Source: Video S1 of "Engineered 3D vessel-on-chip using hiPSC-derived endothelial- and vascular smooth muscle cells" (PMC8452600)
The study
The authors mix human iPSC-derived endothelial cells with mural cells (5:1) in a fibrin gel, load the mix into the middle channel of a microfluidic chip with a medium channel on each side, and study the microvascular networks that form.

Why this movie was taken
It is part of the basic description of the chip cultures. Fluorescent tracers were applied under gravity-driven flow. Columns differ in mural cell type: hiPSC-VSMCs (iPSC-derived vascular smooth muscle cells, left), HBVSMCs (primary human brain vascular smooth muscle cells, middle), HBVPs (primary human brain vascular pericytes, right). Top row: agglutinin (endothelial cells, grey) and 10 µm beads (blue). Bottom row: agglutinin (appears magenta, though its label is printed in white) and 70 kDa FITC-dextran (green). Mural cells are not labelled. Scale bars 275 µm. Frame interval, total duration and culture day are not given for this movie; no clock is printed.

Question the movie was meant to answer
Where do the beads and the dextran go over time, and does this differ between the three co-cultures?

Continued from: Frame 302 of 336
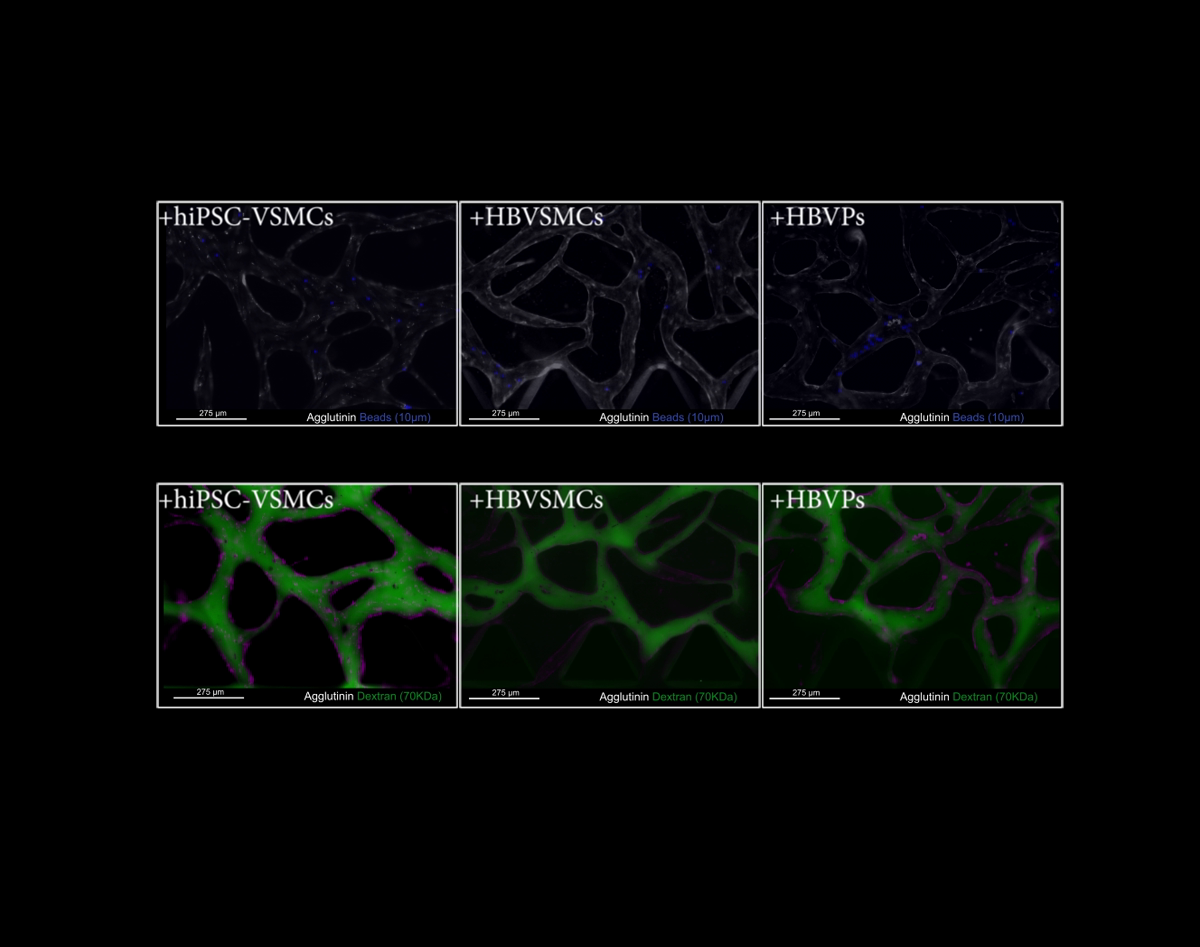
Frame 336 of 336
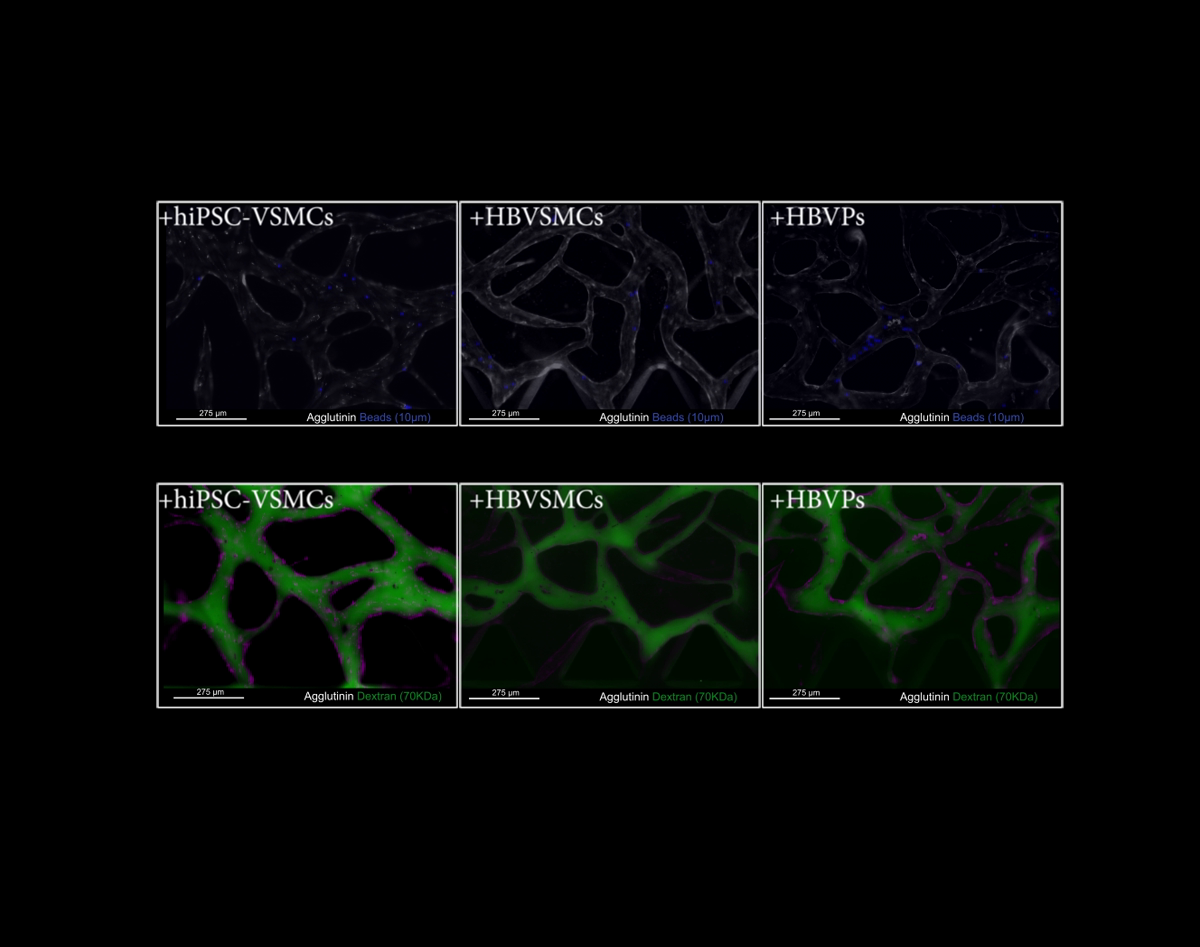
Flow still moves beads through the HBVSMC network as the recording ends. The bead I followed into the vessel mouth goes on leftward and starts up around the post, roughly 100 µm. Past the post, beads drift farther into the onward branch, but one near the next gap between posts barely advances. In the HBVP network, beads below the junction still creep, and one clears the right limb.

Dextran has almost reached a plateau. The lower HBVSMC route is now well filled, while a thin oblique HBVSMC branch with two distinct walls stays poor in tracer. Beside the thin right-hand branch, dextran now reaches about 50 µm from the lumen at a quarter of its peak, twice the starting distance. The glow surrounds a corner where the matching bead recording shows a thin endothelial process entering the gel. Focal leak at an immature sprout is probable, though not proven in a single plane. Elsewhere the gel barely brightens.

The bead and dextran recordings overlap in the HBVSMC and HBVP networks, so tracers can be compared there. With one network shown per culture and unlabelled mural cells, differences cannot be assigned to mural cell type.

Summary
Human iPSC-derived endothelial cells, co-cultured with unlabelled mural cells, form branching lumens through which gravity-driven flow carries tracers. In the hiPSC-VSMC network, beads stream from the lower edge around both sides of the oval loop and turn over throughout, apart from three retained beads. In the HBVSMC network, beads reach the vessel mouth between the posts from about frame 94, then pass leftward over the post into the neighbouring branch; two others come to rest elsewhere. In the HBVP network, the bead group at the junction creeps through it into both limbs around a gel island. Typical moving beads cover about 9, 5 and 2.5 µm per frame respectively, comparable only if the recordings share a frame interval.

Dextran fills most hiPSC-VSMC vessels from the start; later it falls slightly in the upper left vessels and rises toward the right. It spreads gradually in the other two: counting lumen above one fixed brightness, the filled share rises from about 42 to 91% in HBVSMC and 59 to 88% in HBVP. One site in the HBVSMC network shows probable focal leak.

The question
The movie answers this partly. Beads stay inside agglutinin-outlined vessels in all three cultures, fastest in the hiPSC-VSMC network and slowest at the HBVP junction. Dextran is already nearly everywhere in the hiPSC-VSMC vessels at frame 1, fills the lower HBVSMC route progressively (compare frames 1, 87, 173 and 336), and rises less evenly in the HBVP network. Most gel barely brightens, but dextran spreads about 50 µm from one thin HBVSMC branch. The hiPSC-VSMC gel is displayed as pure black, so a faint leak there would be hidden, and no permeability was measured. With one network shown per bead or dextran recording, no time scale, and possibly different tracer starting times, differences cannot be attributed to mural cell type.

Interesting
1. The HBVSMC bead and dextran recordings overlap in the same network. The slowly filling lower route is the one beads take over the post, and the dextran-rich upper junction lies on the early leftward bead stream. Unequal resistance or path length probably sets arrival. I am confident of the match, less so of the cause. Simultaneous tracer injection with bead velocimetry and 3D lumen diameters would test it.

2. HBVP beads crawl only about 5–30 µm per 43 frames below the junction while approaching it faster, and dextran brightens slowly in the same limb. Together these suggest slow flow, with wall rolling or bead crowding possibly adding drag. The creep is clear; its cause is not. Non-adhesive beads, a higher pressure and labelled pericytes would separate these explanations.

3. A thin oblique HBVSMC branch has two clear walls, receives no tracked beads and stays poor in dextran to frame 336, with tracer creeping in only near its ends. It may link points of nearly equal pressure, or be closed somewhere. In developing vessels, flow-guided endothelial migration is proposed to stabilise high-shear segments and promote regression of low-shear ones (PMC4401640), so this branch might regress, but that is a guess. Confocal sections and imaging over days would test it.

4. The spreading dextran glow surrounds a corner of the HBVSMC network from which a thin endothelial process enters the gel. Immature junctions at a sprout could leak there. Spread is fairly certain, leak probable, and the sprout as cause a guess; out-of-focus lumen filling slowly is the alternative. Confocal stacks with VE-cadherin staining would decide.

